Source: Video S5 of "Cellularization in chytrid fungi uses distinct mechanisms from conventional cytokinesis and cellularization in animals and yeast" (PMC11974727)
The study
The authors film living cells of the chytrid fungus Spizellomyces punctatus. A spherical mother cell (sporangium) holding many nuclei in a shared cytoplasm is divided into many daughter cells, each with one nucleus. They use fluorescent markers, inhibitors and laser ablation to ask how this is done.

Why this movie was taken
It is part of the description of cells not treated with inhibitors, following microtubules together with membrane. Green is mClover3-alpha-tubulin (microtubules); magenta is FM4-64, a membrane dye. Nuclei are not labelled separately. Two panels, left and right, show two sporangia side by side, each with its own printed clock; parts of neighbouring cells are also in view. Spinning-disk confocal time-lapse, one image every 5 min, clock running from 0 to 295 min. Scale bars 5 µm.

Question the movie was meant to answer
How are microtubule structures arranged in the sporangium over time, and how does their position relate to the membrane before and during division into daughter cells?

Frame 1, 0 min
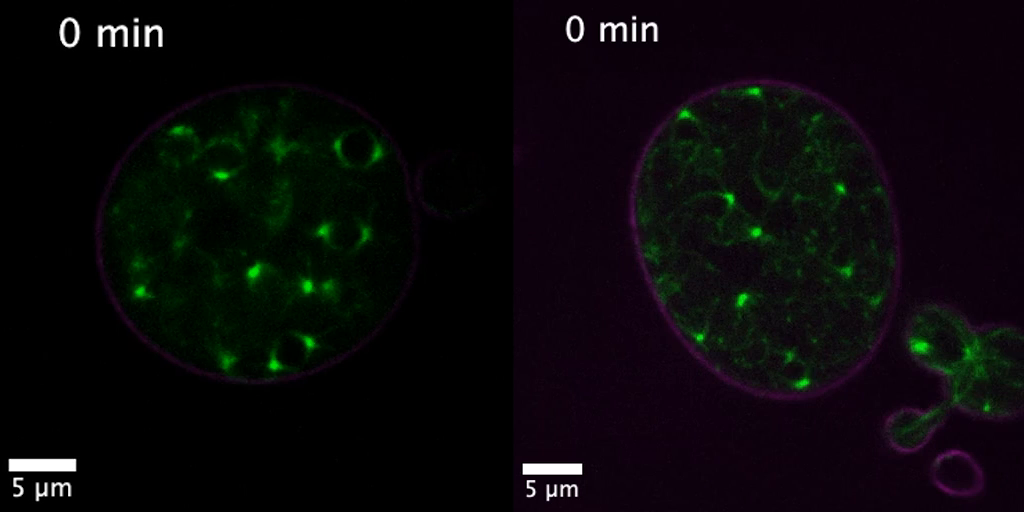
Each large sphere is a sporangium of *Spizellomyces*, a walled coenocyte whose many nuclei share one cytoplasm. In chytrids generally, nuclei multiply by rounds of mitosis without cytokinesis. The cytoplasm is then partitioned around them, and each daughter becomes a uninucleate zoospore whose centriole serves as the basal body of its flagellum. Tubulin here reports the microtubule-organising centres, presumably centrosomes, and the arrays they nucleate. FM4-64 reports the plasma membrane and any membrane derived from it. The experiment asks whether these centres take up positions relative to the membrane before cleavage, and whether furrows form in register with them.

Neither sporangium has begun dividing: FM4-64 outlines only the surface, with no internal partitions. The left sporangium is probably still in its nuclear division phase. Several round, tubulin-poor spaces about 3 µm wide, most likely nuclei, carry bright foci at opposite sides with microtubules hugging their margins, as expected when duplicated centrosomes have separated before spindle assembly. Several nuclei share this arrangement, hinting at synchrony. In the right sporangium most foci appear single, and long curved microtubules run through the cytoplasm, which fits interphase better, although one optical section can miss a partner. Foci lie both deep inside and near the surface, so the centres are not yet uniformly cortical.

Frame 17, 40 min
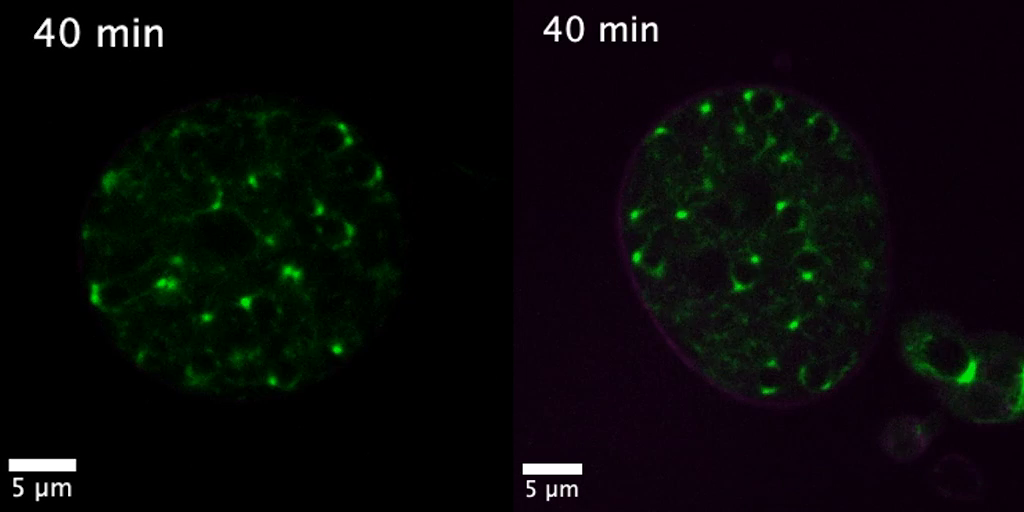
The left sporangium carried its nuclei through a synchronous mitosis, confirming that the paired foci at 0 min were spindle poles in the making. By 5 min the spaces between the foci had filled with compact, spindle-shaped bundles, about a dozen in this section, while cytoplasmic microtubules nearly vanished, probably because tubulin was redeployed into spindles. By 10 min the spindles were gone, and single foci again sent long microtubules through the undivided cytoplasm. Such synchrony suggests a shared cell-cycle signal. Foci then capped rounded nuclei, and by 40 min several are close doublets, probably centrosomes duplicating or separating for another round.

The right sporangium shows no spindles here. Its foci were mostly large and single at 10 min, several were close doublets at 15 min, and by 20 min they were smaller and more numerous, about 31 in the section against 23. Its centrosomes have therefore probably duplicated and separated, the step the left cell reaches at 40 min, and by 40 min some nuclei carry opposed foci. A mitosis hidden between two views cannot be excluded, since mitosis in this species takes less than 5 min (PMC7213984), but the doublets fit centrosome separation better.

FM4-64 reveals no internal membrane, so nuclear division remains uncoupled from cytokinesis.

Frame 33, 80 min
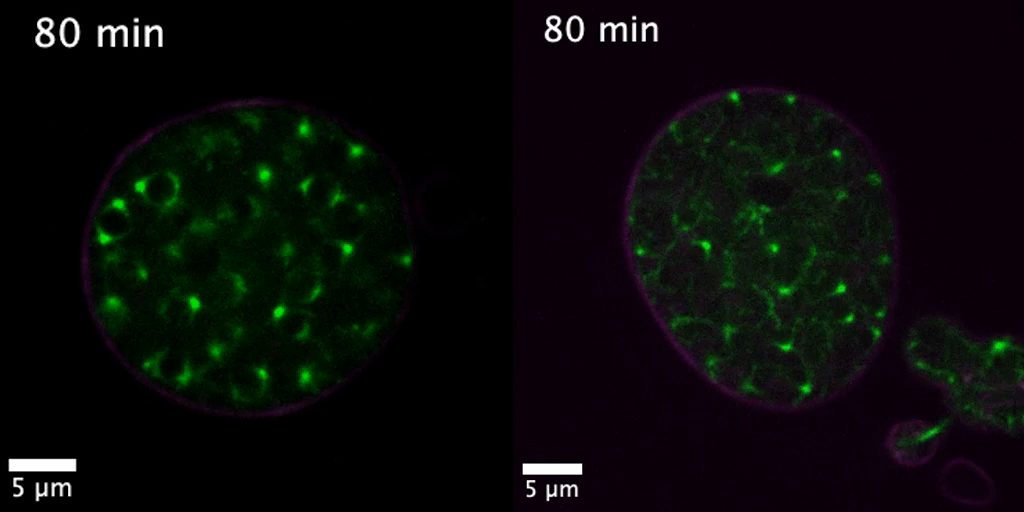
The right sporangium took its nuclei through a synchronous mitosis while its cytoplasm stayed undivided. From 45 to 65 min its centrosomes sat on opposite sides of many nuclei; by 65 min these poles had enlarged and the fine cytoplasmic microtubules had thinned. At 70 min spindles up to about 4 µm long filled the section, pointing in varied directions. By 75 min they had disassembled, leaving compact foci that again radiate long, wavy interphase microtubules, still present at 80 min. Tubulin therefore probably cycles between one shared cytoplasmic array and the many spindles, and spindle assembly and loss together take less than 10 min.

The left sporangium shows no spindles here but now looks much as the right did at 65 min: large paired poles and few long microtubules, suggesting mitosis is near. A small neighbour formed thick, possibly spindle-like bundles at 45-50 min, on its own schedule. The timing signal therefore seems to act within each cell's cytoplasm.

FM4-64 still marks only the surface, and many foci remain deep, so neither cell shows a settled cortical arrangement.

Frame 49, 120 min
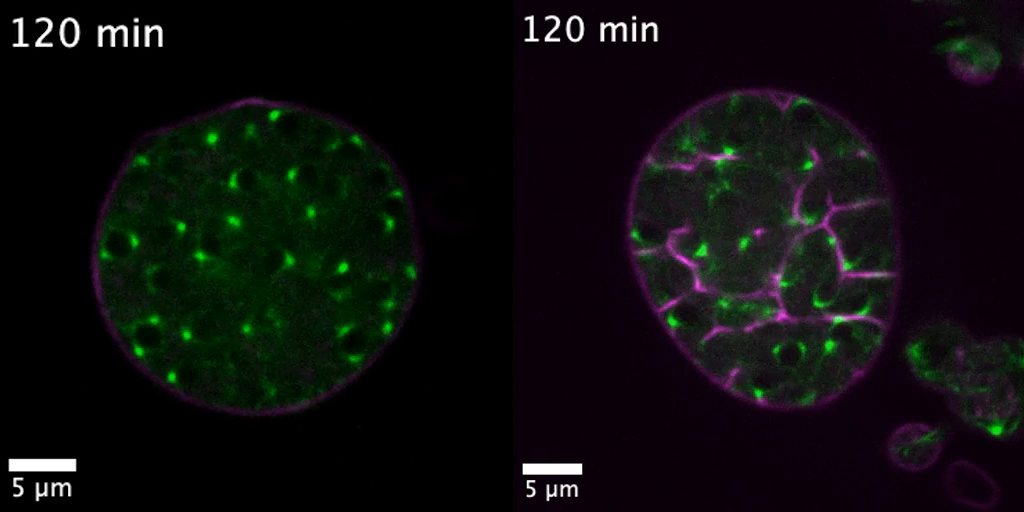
The right sporangium has switched from nuclear division to cellularization, and its centrosomes moved toward the membrane first. After the 70 min mitosis, foci gathered beneath the surface: at 100-110 min about half lie within 2.5 µm of it, against about a third just after the mitosis, and nuclei line the periphery with foci mostly on their outward side. FM4-64 patches appeared among these cortical foci at 100 min and enlarged to 110 min, probably as membrane was delivered or folded there. By 115 min furrows had already cut deep into the cytoplasm, the longest about 8 µm, so ingression is fast once it starts, unless part of a sheet entered this section from above or below. By 120 min the furrows branch and join but are still open-ended, bounding territories large enough for several nuclei, with many foci on or beside the new membrane. This order suggests that centrosomes help choose cleavage sites, though proximity alone cannot prove it. A brief mitosis between the 5 min views before furrowing cannot be ruled out.

The left sporangium completed the predicted mitosis: spindles filled it at 85 min and were gone by 90. At 120 min foci cap nuclei, a few apparently with opposed pairs, and no FM4-64 patches have formed 35 min after division, so this cell may be preparing another nuclear cycle.

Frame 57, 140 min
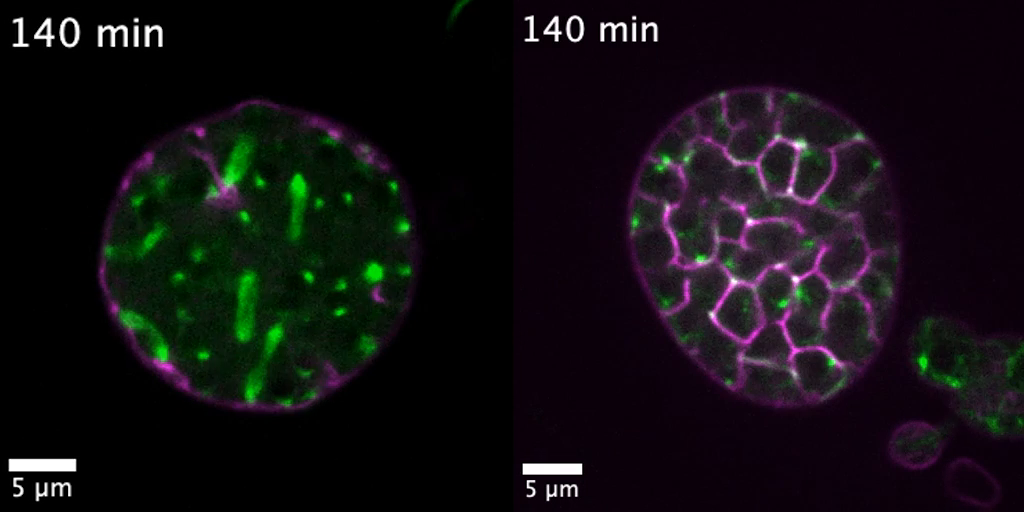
The right sporangium has divided most of this section into roughly nucleus-sized territories. The furrows were open-ended and branched at 125 min, and by 140 min they join into polygons about 3-5 µm across, many surrounding one tubulin-poor space, probably a nucleus. Some edges still end freely, so cytoplasm may remain connected. Tubulin foci persist on or beside the membranes, several at junctions, while long microtubules have become sparse. The partitions differ between time points, suggesting remodelling, though focal shifts may contribute.

The left sporangium formed cortical FM4-64 patches from 125 min. They spread along the surface, some beside foci, and one strand now reaches inward. At 140 min six or seven thick tubulin rods appear abruptly, the longest about 5-6 µm, most likely elongated spindles of another mitosis. This division looks less synchronous than the one at 85 min, when spindles filled the section: beside the rods, round tubulin-poor nuclei still carry single foci. H2B in a companion film of untreated cells likewise shows condensed and round nuclei side by side in the last division. Early axonemes are a less likely alternative. If the rods are spindles, cortical membrane accumulation can begin before nuclear division ends, so the two programmes overlap here.

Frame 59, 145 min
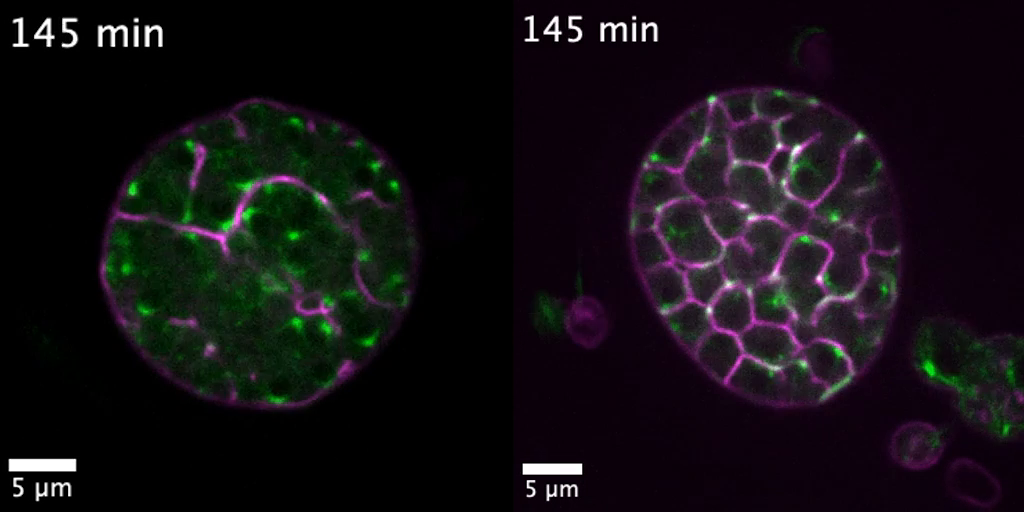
The left sporangium left mitosis and began large-scale cleavage within one 5 min interval. Every thick tubulin rod is gone, replaced by compact foci and hazy cytoplasmic tubulin. Such rapid, collective loss fits spindle disassembly and argues against early axonemes, which are normally stable. The rods' length at 140 min suggests late, elongated spindles.

FM4-64 now marks a sheet running from the surface to the cell centre and arching around toward the far side, with shorter segments and a small loop elsewhere. Mitotic exit could release furrow growth, but the close timing may be coincidence: in a companion film of H2B-labelled cells, the last division ended about 15-20 min before furrows. The steadier interval may be from the first cortical membrane to furrows, about 15 min in the right cell and 15-20 min here. Sheets may also have entered this section from above or below. Several foci sit against the new membrane, but others remain free in the cytoplasm, so centrosome-membrane pairing is still partial.

The right sporangium enclosed more nucleus-sized territories, but some partitions still end freely. Tubulin now follows several of its membrane edges, perhaps as microtubules spreading from the junctional foci.

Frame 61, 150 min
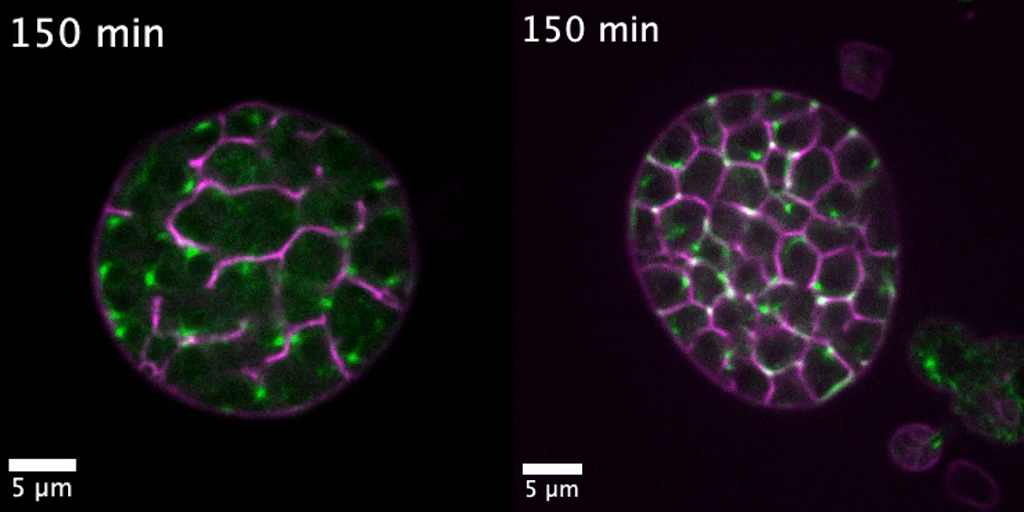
The left sporangium is extending and branching its cleavage membrane, but it has not yet separated individual nuclei. FM4-64 now marks long, kinked sheets joined at several three-way junctions. One sheet bounds an open-sided territory about 10 by 5 µm, large enough for several nuclei, and many ends remain free. The 145 min surface-to-centre sheet is no longer recognisable, so the furrows are probably still being remodelled as well as lengthened, although cell or focal movement could shift what this section cuts. No spindles have returned, consistent with mitotic exit preceding large-scale cleavage. Some tubulin foci sit beside sheets and branch points, but others cap nuclei near the surface or lie off the membrane, so pairing is still incomplete.

The right sporangium has closed most remaining gaps, giving a nearly continuous polygonal network around territories about 3-5 µm wide. Foci persist at many edges and junctions, so centrosome-membrane association outlasts furrow ingression. A single section cannot show whether the daughters are fully separated.

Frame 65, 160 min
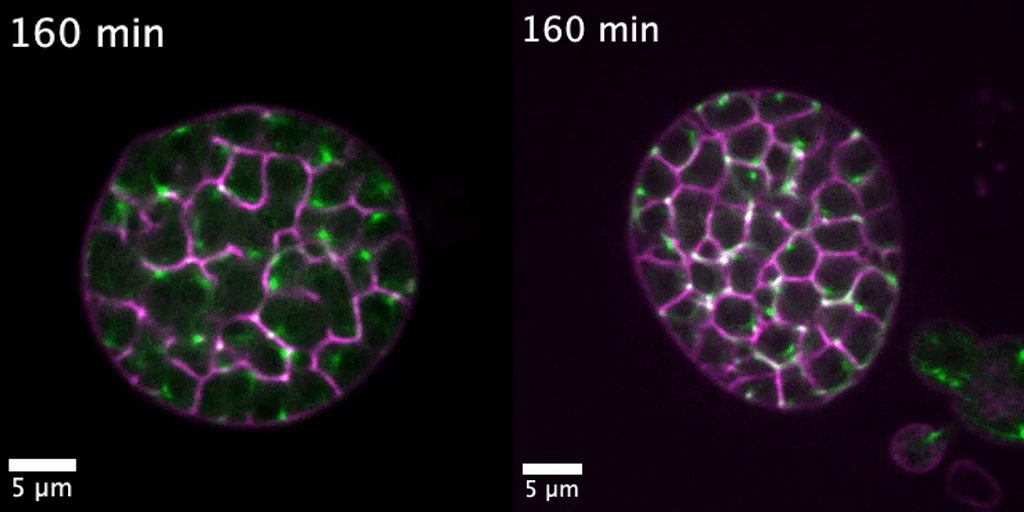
The left sporangium is subdividing its shared cytoplasm by branching its furrows and joining them. The long sheets around multinucleate-sized territories gave way by 155 min to zigzag membranes with short side branches. By 160 min these form a more connected network, including a pocket about 3 by 4 µm, close to nuclear size. A territory about 7 µm across remains, with a short membrane segment inside that may be a new partition. Many ends are still free. Because the pattern differs so much every 5 min, the sheets are probably mobile, though cytoplasmic or focal movement could also change what is cut.

Tubulin foci now sit at more branch points and along more sheets, some with short microtubules fanning along the membrane or a nuclear margin. This strengthens the pairing seen earlier, but does not show whether centrosomes guide furrows or are carried by them.

The right sporangium keeps its nucleus-sized mosaic. Its interior borders still shift while foci near the surface change less, and a few gaps mean complete separation remains unproven.

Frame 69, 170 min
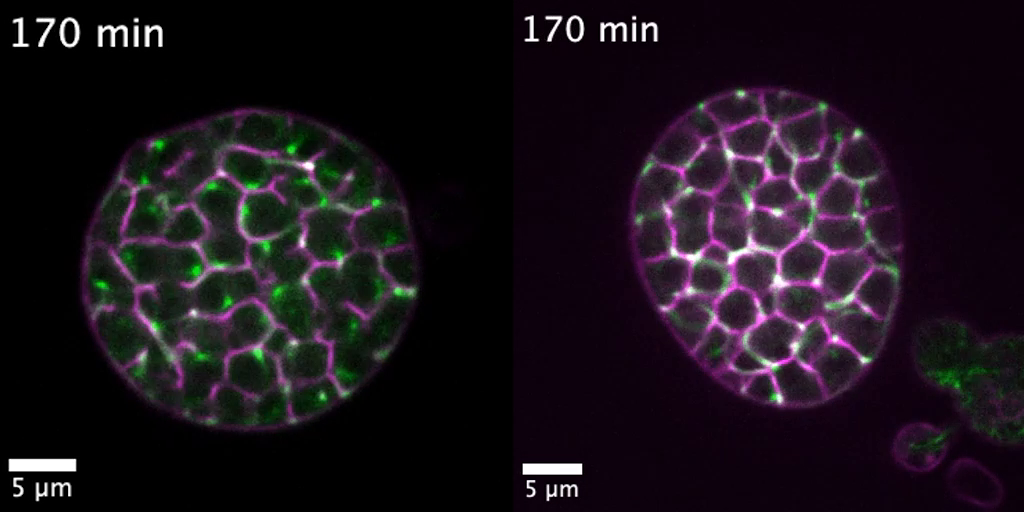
The left sporangium is partitioning its cytoplasm down to single nuclei. At 165 min a few closed or nearly closed polygons sit beside long, open-ended sheets. By 170 min the large territories have mostly been replaced by compartments about 3-5 µm wide, many around one tubulin-poor space, although open cups and free ends remain. It has reached this stage about 25 min after large-scale cleavage began, roughly the pace of the right cell. Foci lie along many curved membranes, and microtubules fan from some into the narrow gap between membrane and presumed nucleus. Such arrays could hold each nucleus against its furrow, helping to allot one per daughter, but this is inference.

The right sporangium keeps its mosaic, while tubulin spreads further along its borders: curved tracks follow several edges at 165 min, and many interior junctions carry both markers at 170 min. These may be cortical microtubules or early axonemes growing between daughters; one section cannot tell which. Foci at the sporangium surface persist.

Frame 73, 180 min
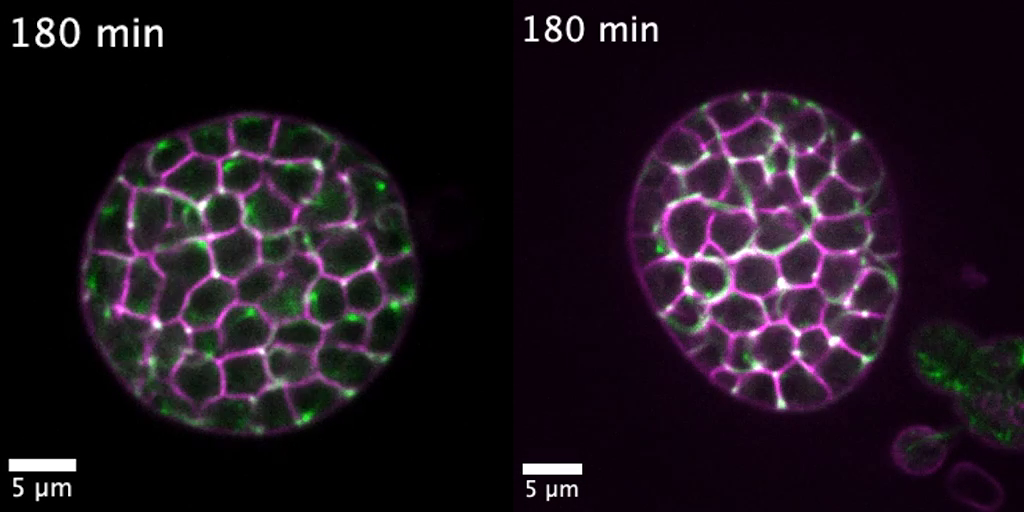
The left sporangium is closing its partitions into an almost continuous mosaic. At 175 min closed polygons still sat beside open cups and free-ended sheets. By 180 min most borders meet at three-way junctions around compartments about 3-5 µm wide, many with one tubulin-poor space. It reached this about 35 min after large-scale cleavage began, and a few incomplete borders and blurred areas remain. Centrosomal foci still lie against many compartment walls, some fanning short microtubules along the presumed nucleus, so the pairing persists as territories close.

The right sporangium keeps its mosaic while tubulin extends around individual daughters. One compartment about 3 µm across is nearly ringed by tubulin at 175 and 180 min, and curved tracks follow several neighbours. Such long, smooth tracks, persisting as borders shift, favour growing axonemes, which in other chytrids wrap around the developing zoospore, but cortical microtubule bundles remain possible. The left cell shows fewer such tracks, consistent with its later cleavage.

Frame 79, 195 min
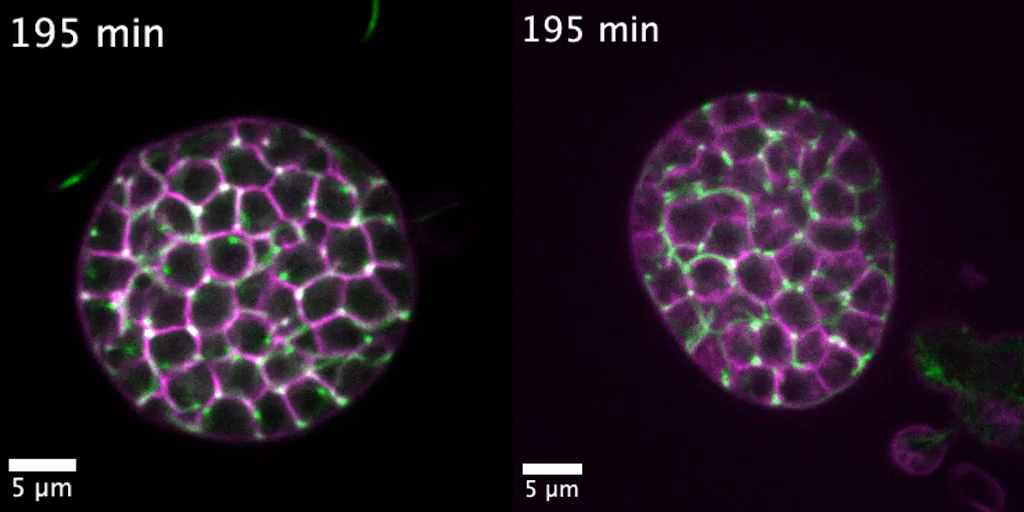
The daughters of the right sporangium appear to be moving from cleavage into maturation. Until 190 min FM4-64 stayed in sharp borders, but by 195 min those borders are dimmer and the dye forms a haze inside many daughters. Such a collective change within 5 min could reflect membrane uptake or a rearrangement of the cleavage membranes; altered dye access is also possible. Tubulin now stands out as foci and short segments between daughters, with long arcs still around some, as expected if one section cuts wrapped axonemes at different angles.

The left sporangium keeps its mosaic while tubulin lengthens along its borders: curved tracks appear by 185 min and straighter ones by 190 min, suggesting that flagella are now growing here too. Many foci remain at walls and junctions. Curved tubulin filaments outside this cell at 195 min are probably flagella of zoospores released elsewhere, showing that the marker labels axonemes. Neither sporangium has released daughters.

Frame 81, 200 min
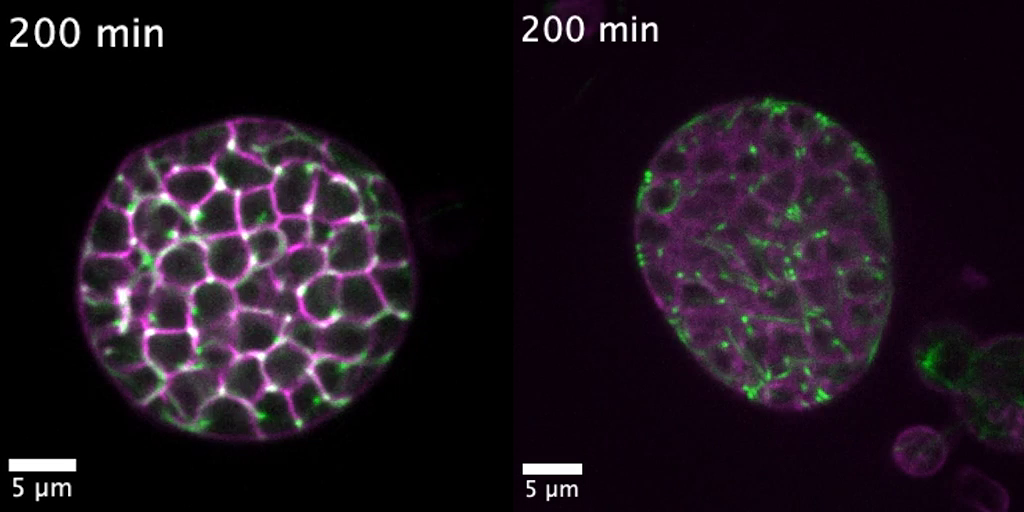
The right sporangium's daughters changed together within 5 min, probably separating and reshaping as they mature. The sharp FM4-64 borders, still mostly legible at 195 min, are now faint and the dye is diffuse around smaller dark spaces, so the main membrane change came in this interval. Membrane uptake, rearrangement or altered dye access could each explain it; loss of the partitions is unlikely, because faint outlines of nucleus-sized compartments remain.

Tubulin has left most continuous border tracks and now appears as discrete dots, often in pairs or clusters near the surface, with straight or gently curved segments several µm long in the interior. Axonemes packed between daughters and cut crosswise or lengthwise would look like this, which strengthens the flagellar reading over cortical microtubules. A tubulin arc still wraps one peripheral daughter.

The left sporangium keeps its sharp mosaic, with tubulin along many borders, so it remains at the earlier stage. Neither has released daughters.

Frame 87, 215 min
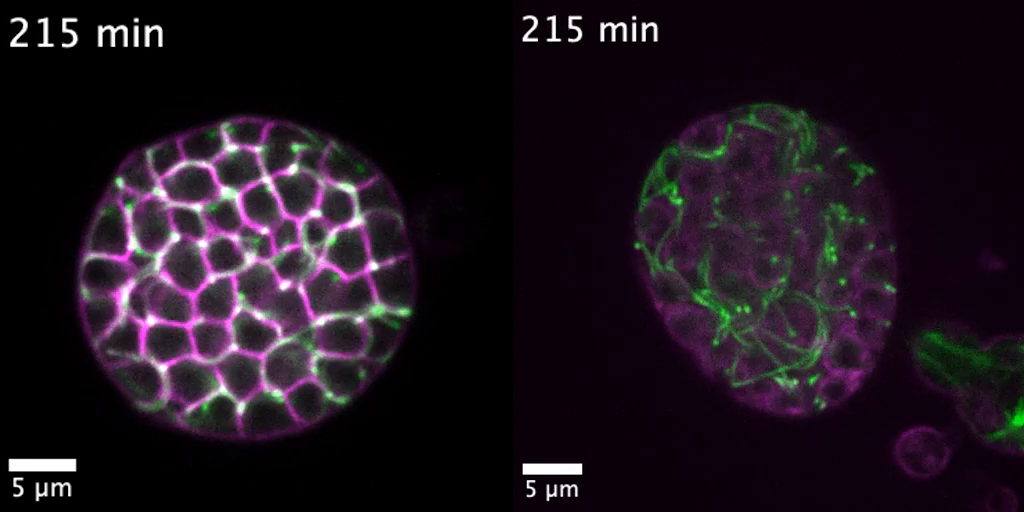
The right sporangium's daughters now appear to be separate zoospores shifting against one another while still held within the sporangium's outline, with long flagella packed between them. At 205 min tubulin filaments run together as branching bundles between rounded daughters. By 210 min they appear as splayed tufts and clusters of dots, and by 215 min as curved filaments up to roughly 8-10 µm long, some looping around daughters. Smooth, parallel filaments of this length strongly favour axonemes over cortical microtubules; the free-swimming zoospore's cilium is 20-24 µm long (PMC7213984), so one section probably shows only part of each. The dots are probably axonemes cut crosswise. The arrangement is almost entirely new every 5 min, which fits daughters moving before release, although flagellar beating or focal shifts could contribute. FM4-64 remains diffuse, with rounded daughter outlines still visible, so the partitions have not been lost.

The left sporangium keeps its sharp, tightly packed mosaic. Individual polygons change shape and contacts while tubulin stays along many borders and junctions, so its daughters have not yet undergone the collective FM4-64 change. Neither sporangium has emptied.

